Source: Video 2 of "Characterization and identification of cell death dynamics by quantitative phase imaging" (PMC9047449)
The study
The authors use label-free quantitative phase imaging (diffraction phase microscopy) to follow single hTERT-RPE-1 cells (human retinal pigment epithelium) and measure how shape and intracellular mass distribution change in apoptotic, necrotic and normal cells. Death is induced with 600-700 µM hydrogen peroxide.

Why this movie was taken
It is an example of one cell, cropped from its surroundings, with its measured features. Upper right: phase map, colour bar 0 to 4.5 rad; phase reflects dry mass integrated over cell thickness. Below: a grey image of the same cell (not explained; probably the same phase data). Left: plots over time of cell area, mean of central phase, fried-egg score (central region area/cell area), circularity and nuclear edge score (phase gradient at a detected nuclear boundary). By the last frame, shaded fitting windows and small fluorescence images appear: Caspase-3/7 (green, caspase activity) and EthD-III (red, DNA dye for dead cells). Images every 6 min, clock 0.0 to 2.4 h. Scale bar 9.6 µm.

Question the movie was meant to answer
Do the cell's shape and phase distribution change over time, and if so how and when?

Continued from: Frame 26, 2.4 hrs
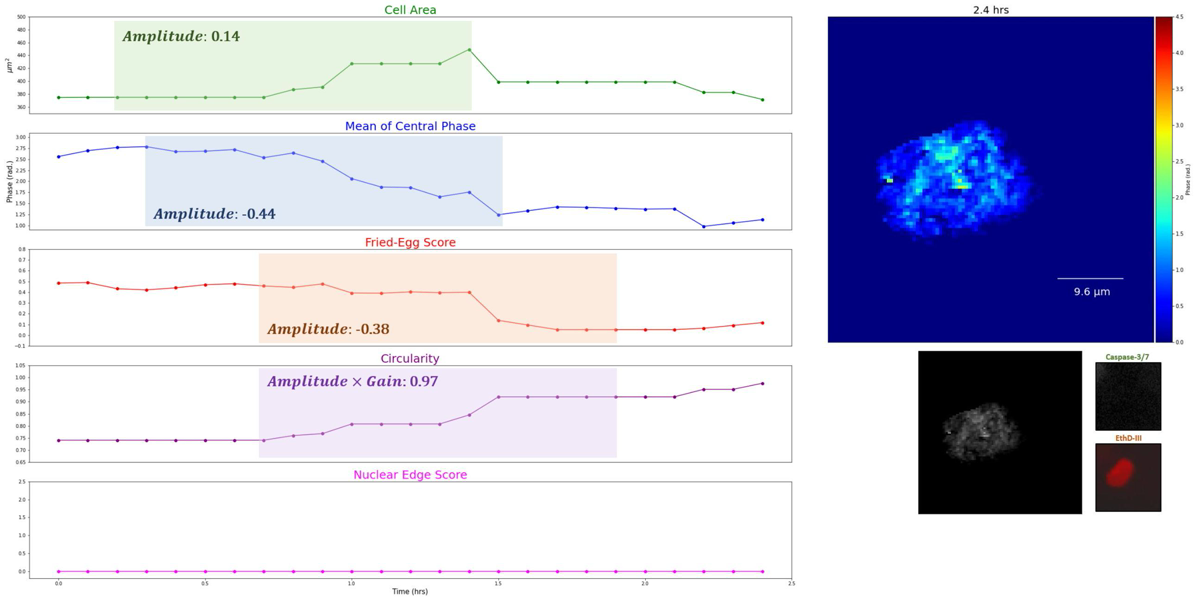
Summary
An attached RPE-1 cell keeps its volume and proteins by means of ion pumps and an intact membrane, and its shape by actomyosin tension on adhesions. Until about 0.7 h this cell kept its elongated form and its dry mass, with central phase fluctuating between 2.5 and 2.8 rad, no more than in the study's dye-negative cell. From 0.8 to 1.1 h it broadened (area 375 to 427 µm²) while central phase fell to 1.87 rad and summed phase fell by about a quarter. That fits leakage of soluble protein, probably through a failing membrane, perhaps with water entry. Area peaked near 449 µm² at 1.4 h. By 1.5 h summed phase had halved again, central phase was 1.24 rad, and the thinned edge and process were largely below detection. A depleted shell with about a third of the original summed phase then persisted; at 2.2 h its texture changed without further loss. The final dye images show an EthD-III-filled oval nucleus and no caspase-3/7 signal above background. Together these favour necrosis, probably peroxide-induced, although this cell's treatment is not stated.

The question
Yes, shape and phase distribution both change, and the movie shows this clearly for this one cell. Little net change occurs until 0.7 h (0.0 and 0.5 h frames). Area and circularity then rise as central phase falls, mainly at 0.8–1.1 h. By 1.5 h phase and fried-egg score have dropped sharply (0.40 to 0.13), and the 2.3 and 2.4 h frames show no recovery.

How it happens is answered only partly. Protein leakage is inferred, some steps may include a phase-background shift, the late area loss and near-circular outline may reflect lost thin margins, and flat stretches of area may be held values. Broadening, rounding and a falling fried-egg score also occur in the study's caspase-positive cell. What sets this cell apart is the size of its mass loss, the absence of a condensed nucleus and the missing caspase signal. The undated dyes support necrosis but do not time rupture.

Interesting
1. Dry mass falls in two main steps, 0.9–1.1 h and 1.4–1.5 h. The membrane may first pass small proteins and then open wider. Much of the loss is greatest where the cell is thick, as leakage predicts, but the 1.0–1.1 h part is uniform and could be background. Confidence is moderate for two steps, low for the mechanism. Integrated phase with a cell-free background reference, plus timed entry of size-graded dextrans, would test it.

2. Broadening overlaps with mass loss and stays modest, about 20% at peak, whereas the caspase-positive cell broadens by about a third and loses only about a quarter of its summed phase. Early leakage may relieve the osmotic force before this cell can balloon, or weakened adhesion may let both cells relax. Confidence is low. In mouse fibroblasts, peroxide-induced necrosis opens the membrane through NINJ1, which swelling can activate (PMC10657445), and glycine blocks NINJ1 clustering (PMC9754625). Volume imaging with a cytosolic fluorescent protein, with osmotic protectants or glycine, could separate these.

3. The nuclear edge score separates the two deaths better than shape does: it stays zero here and in the dye-negative cell, and rises only where a condensed nucleus stands out from thinned cytoplasm. Here the EthD-III-stained nucleus is an uncondensed oval, and nucleoplasm and depleted cytoplasm may have similar optical density. Confidence is high for the pattern in these three cells, low for its generality. Simultaneous phase and H2B or lamin imaging would test it; a nucleolin marker could identify the compact central body seen most clearly from 1.1 to 2.1 h.

